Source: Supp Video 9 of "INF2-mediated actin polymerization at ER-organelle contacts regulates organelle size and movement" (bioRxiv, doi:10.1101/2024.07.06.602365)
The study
The authors use live Airyscan confocal imaging of cultured human U2OS cells to ask what actin polymerised by INF2, a formin with an ER-anchored isoform (INF2-ER), does to endosomes, lysosomes and mitochondria. They remove, restore or over-activate INF2, or use the drug latrunculin B (LatB), which causes loss of actin filaments.

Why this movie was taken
It belongs to the over-activation experiments, in wild-type U2OS cells. Only the lysosome channel is shown, in greyscale: LAMP1-mCherry, a lysosome marker. Four panels, each a different condition: top left, control (GFP alone); top right, wild-type INF2-ER GFP; bottom left, INF2-ER(A149D) GFP, a mutant that escapes autoinhibition and polymerises excess actin; bottom right, the same mutant after 15-30 min in 1 µM LatB, added before filming. The GFP is not shown. The printed clock runs from 0 to 293.820 s over 60 frames, about 5 s apart. Scale bar 10 µm. The movie is identified by file number and panel labels; two sister movies with the same conditions show endosomes and mitochondria.

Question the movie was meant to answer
Does the movement of lysosomes differ between the four conditions, and if so how?

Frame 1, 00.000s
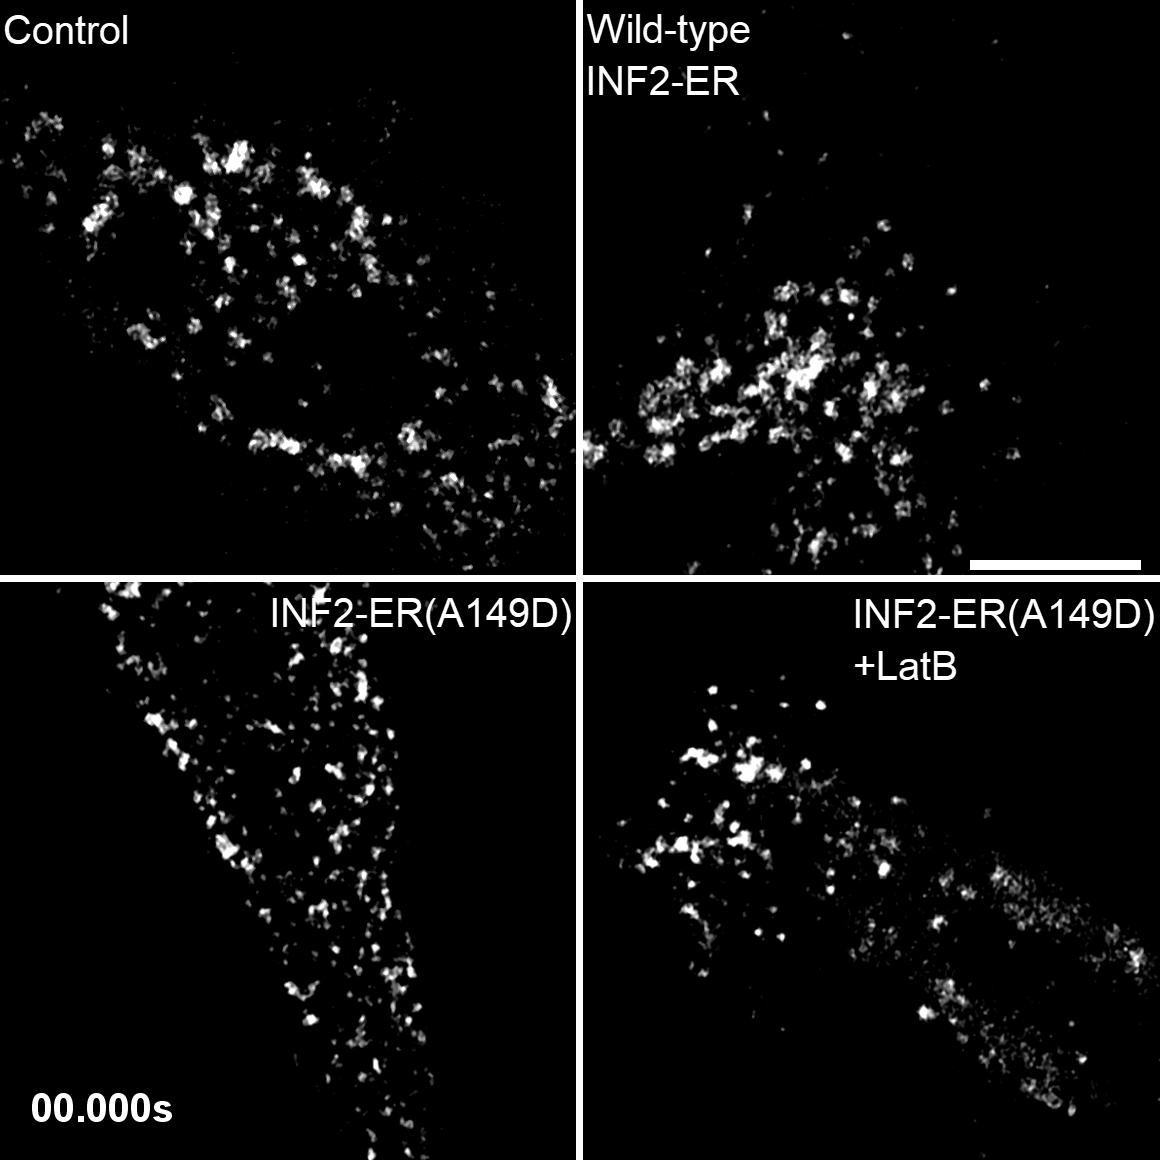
Lysosomes are acidic degradative organelles whose limiting membrane carries LAMP1, so LAMP1-mCherry outlines them as rings or, when small, as spots. Kinesins and dynein carry them along microtubules in runs broken by pauses, while actin can propel, tether or obstruct them. INF2-ER sits on the ER, which contacts lysosomes extensively, and autoinhibition normally restrains it. The A149D mutant escapes that brake, so the movie asks whether excess actin changes lysosome movement, and whether removing filaments with LatB, which sequesters monomers, reverses the effect.

At this first time point each cell shows only a distribution, not motility. The control cell holds ring-like lysosomes and clusters around dark, probably nuclear, space and out into the cytoplasm. With wild-type INF2-ER, many lysosomes crowd next to a dark region that is probably the nucleus, with a few scattered outward. The A149D cell has mostly small, separate lysosomes dispersed along its elongated body, some lining its edge. After LatB, compact bright lysosomes gather toward one end, and fainter, finer LAMP1 signal flanks a probable nucleus. Excess actin might hold lysosomes apart, but with one cell per condition, cell shape or expression level could equally explain these patterns; the coming frames must test movement.

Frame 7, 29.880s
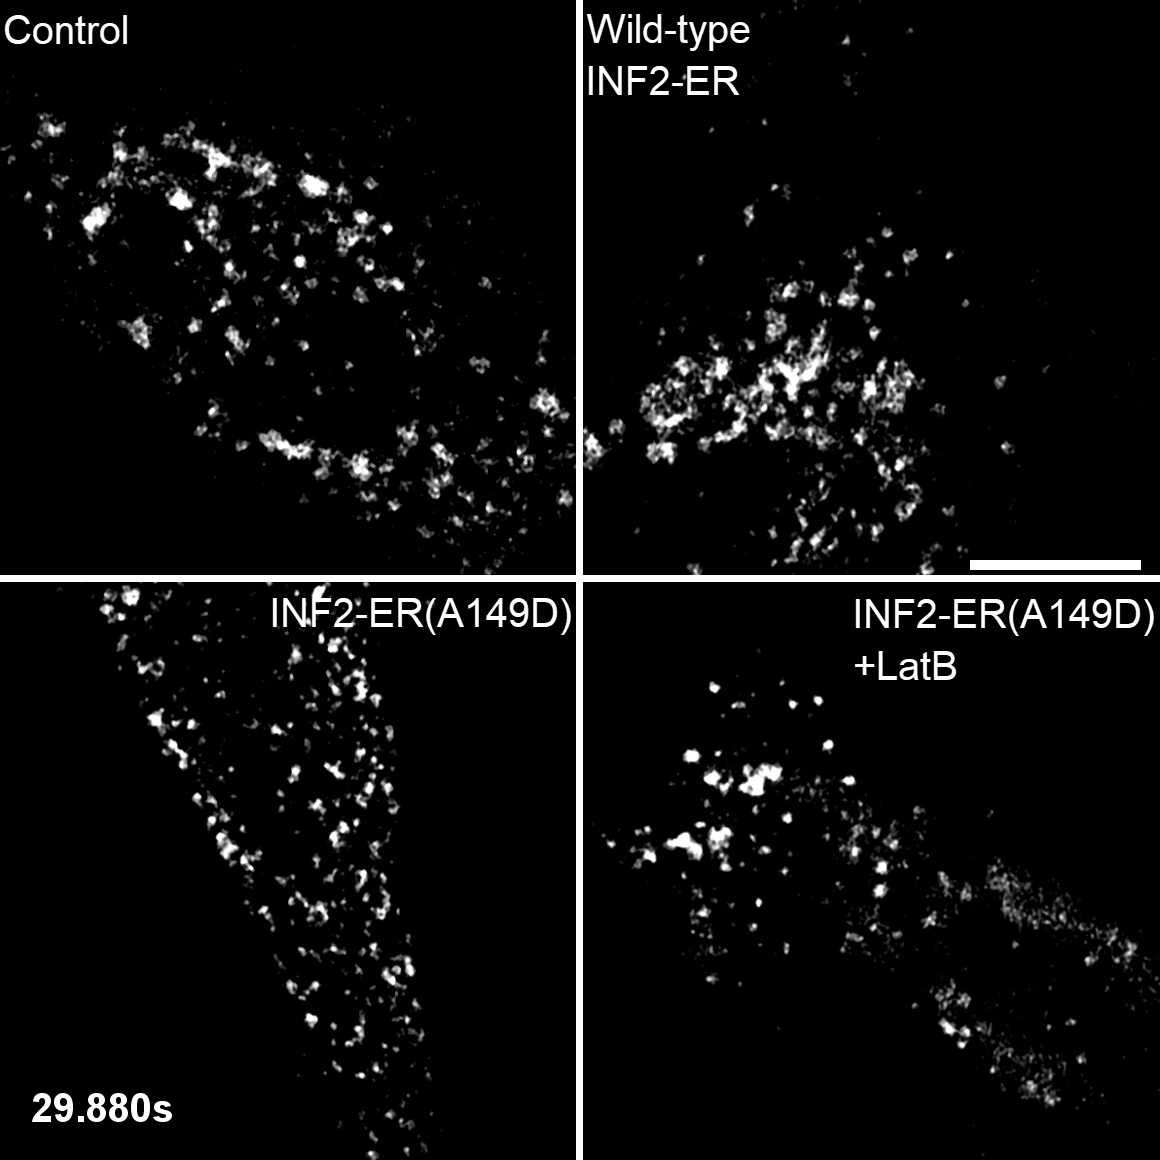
Excess actin appears to hold lysosomes in place: over these 30 s most of the brighter lysosomes in the A149D cell keep their positions and their neighbours, including those lining the edge, while some smaller ones shift or fade locally. In the control, some large perinuclear clusters persist, but others change shape, and the small lysosomes in the peripheral cytoplasm rearrange from one time point to the next. With wild-type INF2-ER, the juxtanuclear crowd broadly stays put while its members reshuffle and scattered outer lysosomes change position, so extra autoinhibited formin does not freeze them.

After LatB, several bright lysosomes take up new positions around the clusters and the clusters regroup, though a few stay nearly fixed. Restored movement fits a filament network that cages or tethers lysosomes against microtubule motors. Lost motor engagement or altered microtubules in the A149D cell remain possible, and five-second sampling cannot separate runs from drift in crowded regions.

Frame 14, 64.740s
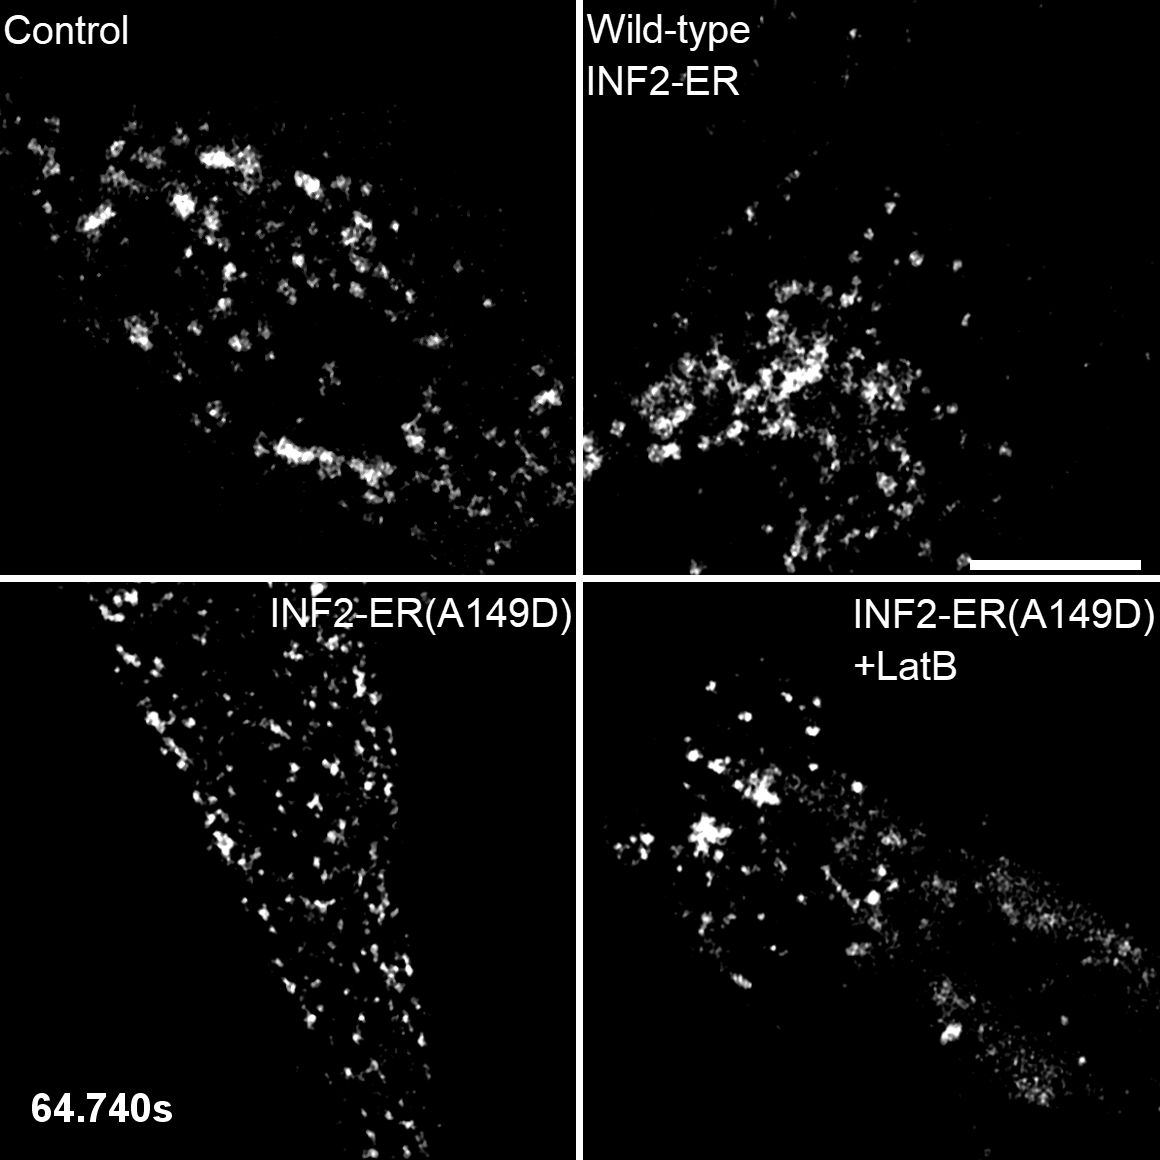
Lysosomes in the A149D cell remain largely held: the chain along the cell edge and many brighter interior ones keep their places for a second half-minute, with mostly local jitter and some exchange among small ones. Persistence over more than a minute favours sustained confinement over a chance pause, though tethering and lost motor engagement remain indistinguishable.

After LatB, lysosomes keep travelling and regrouping. Neighbouring bright ones gather over several time points into one compact cluster, while the cluster beside it reshapes and single lysosomes nearby change position. Toward the cell middle, a thin LAMP1 strand appears and persists for several time points, probably a lysosomal tubule or a file of lysosomes on a microtubule. Motor transport thus probably remains possible despite the mutant.

In the control, the perinuclear row draws into a more continuous band and peripheral lysosomes rearrange. With wild-type INF2-ER, outer lysosomes shift around a stable but internally reshuffling crowd. Clustering does not show fusion, as the membranes are not resolved.

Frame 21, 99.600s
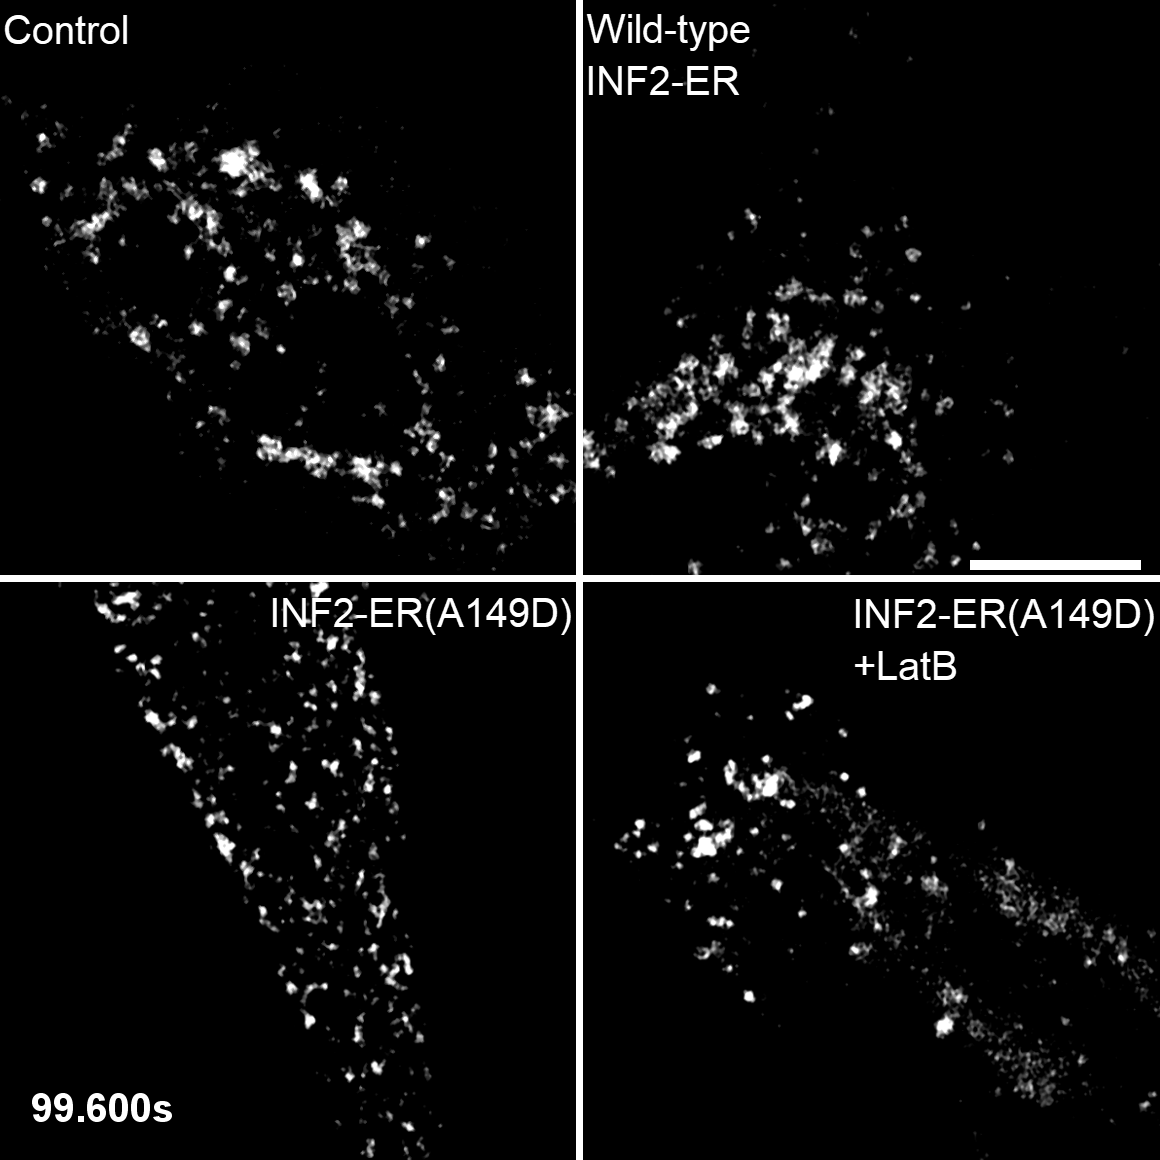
Lysosome clustering after LatB proves reversible: the compact cluster that had gathered loosens into separate bright lysosomes by about 90 s, then partly repacks by 100 s in the same place. Meanwhile, along one side of the cell, a lysosome that had been moving outward covers about 1.5 µm in 5 s and joins others near the margin, and the group stays together. The loosening weakens fusion as an explanation for the earlier gathering and suggests that lysosomes can still be pulled together and apart, probably by opposing microtubule motors. Loss of actin support or passive drift could contribute.

In the A149D cell, the edge chain and most bright interior lysosomes remain recognisable after about 100 s, with only local shape changes and small shifts. This strengthens the case for lasting confinement, though not for its mechanism.

Control lysosomes do not all move alike: the perinuclear row stays anchored, while bright clusters on the opposite side loosen and peripheral lysosomes rearrange. With wild-type INF2-ER, the crowd again holds its place, but lysosomes beyond it regroup between time points. Persistent clusters alone therefore do not signify excess actin; the A149D cell differs in how widely its lysosomes are held.

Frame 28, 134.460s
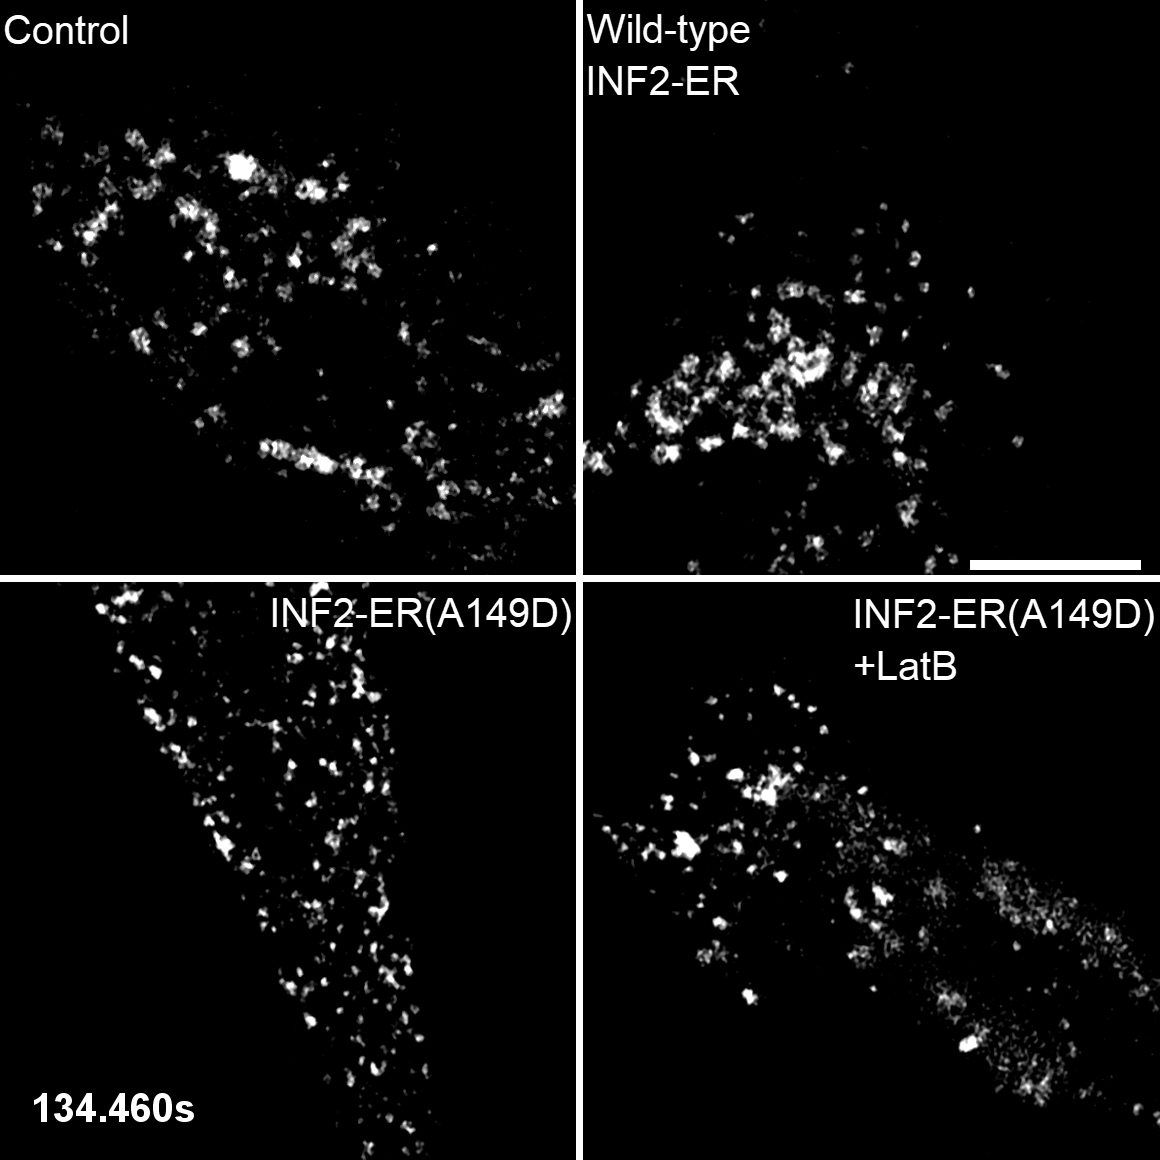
Lysosomes after LatB still move independently of their neighbours: a bright group near one side margin holds together for most of the interval, then gives way within the last few seconds to an arc of smaller lysosomes. Meanwhile, the main cluster sheds members, stays compact and shifts roughly 1.5 µm toward the cell tip. A bright lysosome at the opposite margin moves about 1.5 µm inward within 5 s and is back near its starting point by about 130 s. Such to-and-fro, stop-start displacement suggests intermittent motor pulling more than bulk drift.

Control lysosomes also gather, one loose cluster compacting and staying compact, so clustering is not specific to LatB. Elongated LAMP1 profiles now lie in the peripheral cytoplasm, possibly tubules, or lysosomes smeared by fast travel. With wild-type INF2-ER, the crowd rearranges around small LAMP1-free spaces while outer lysosomes relocate.

The A149D cell still keeps its edge chain and most bright interior lysosomes in place, with small local shifts, extending the apparent confinement beyond two minutes.

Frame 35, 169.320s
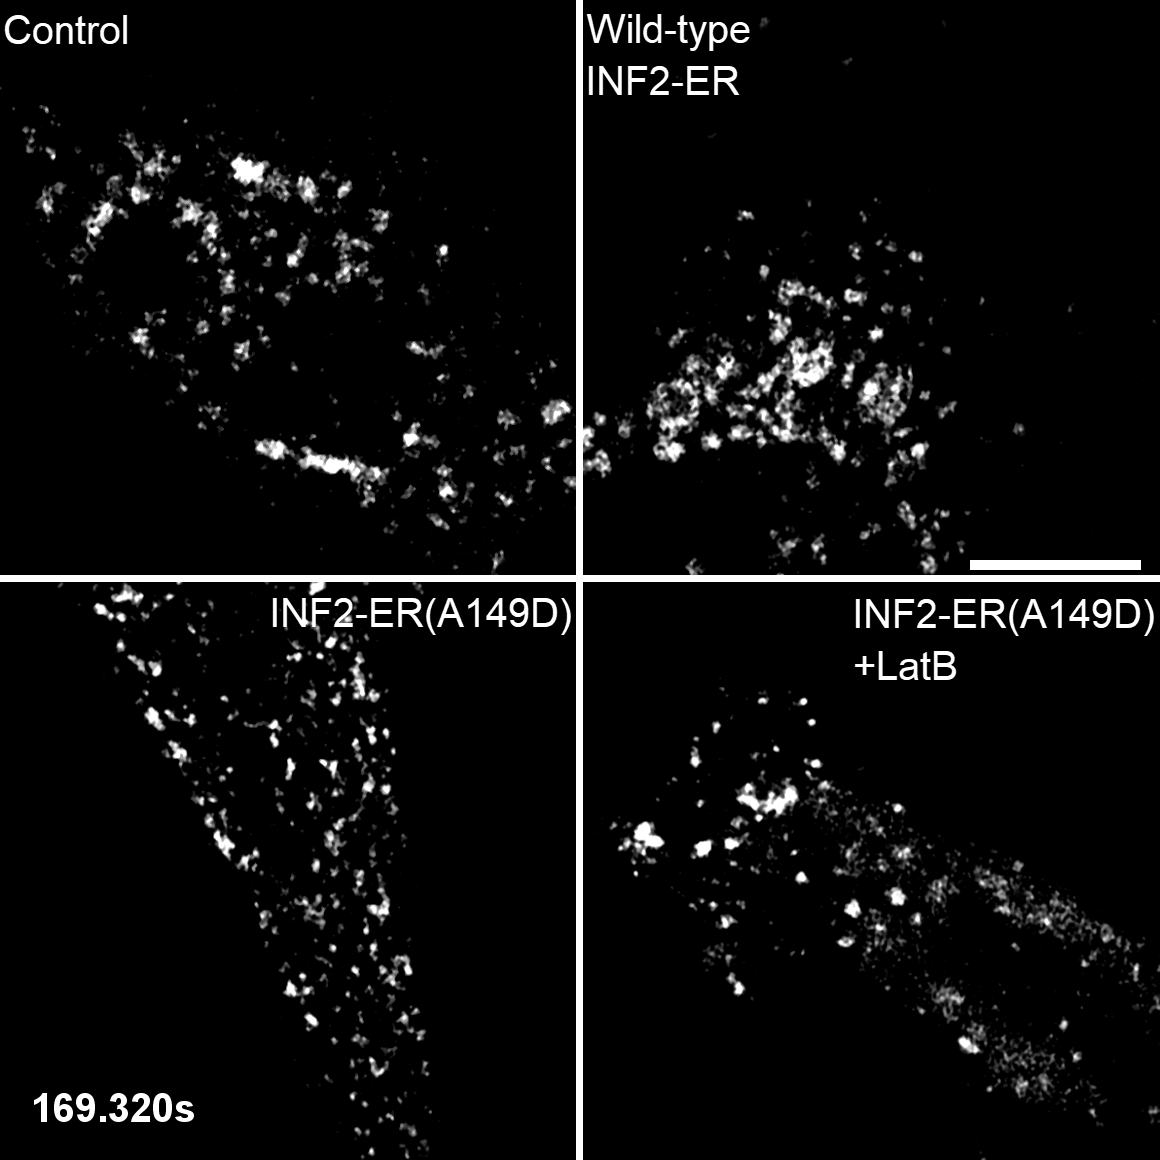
After LatB, lysosomes can leave one cluster and build another nearer the cell end. The compact cluster there first stretches and splits over about 25 s. By the end, several lysosomes have regathered roughly 2-3 µm closer to the tip, while others remain behind as separate bright bodies. The neighbouring cluster spreads into a short arc over the same period. Members parting in this way argue against whole-cell drift and fit motor pulling, probably outward by kinesin for those reaching the tip, although microtubule polarity is not visible.

In the A149D cell, the edge chain and most bright interior lysosomes still keep their order, with only small shifts and a few thin LAMP1 strands between them, so local remodelling continues without much net travel.

The control's perinuclear row tightens again, while its peripheral lysosomes rearrange and the earlier elongated profiles disappear, favouring transient structures. With wild-type INF2-ER, lysosomal membrane still surrounds rounded LAMP1-poor spaces, either grouped lysosomes or enlarged compartments, while the outlying lysosomes shift or vanish.

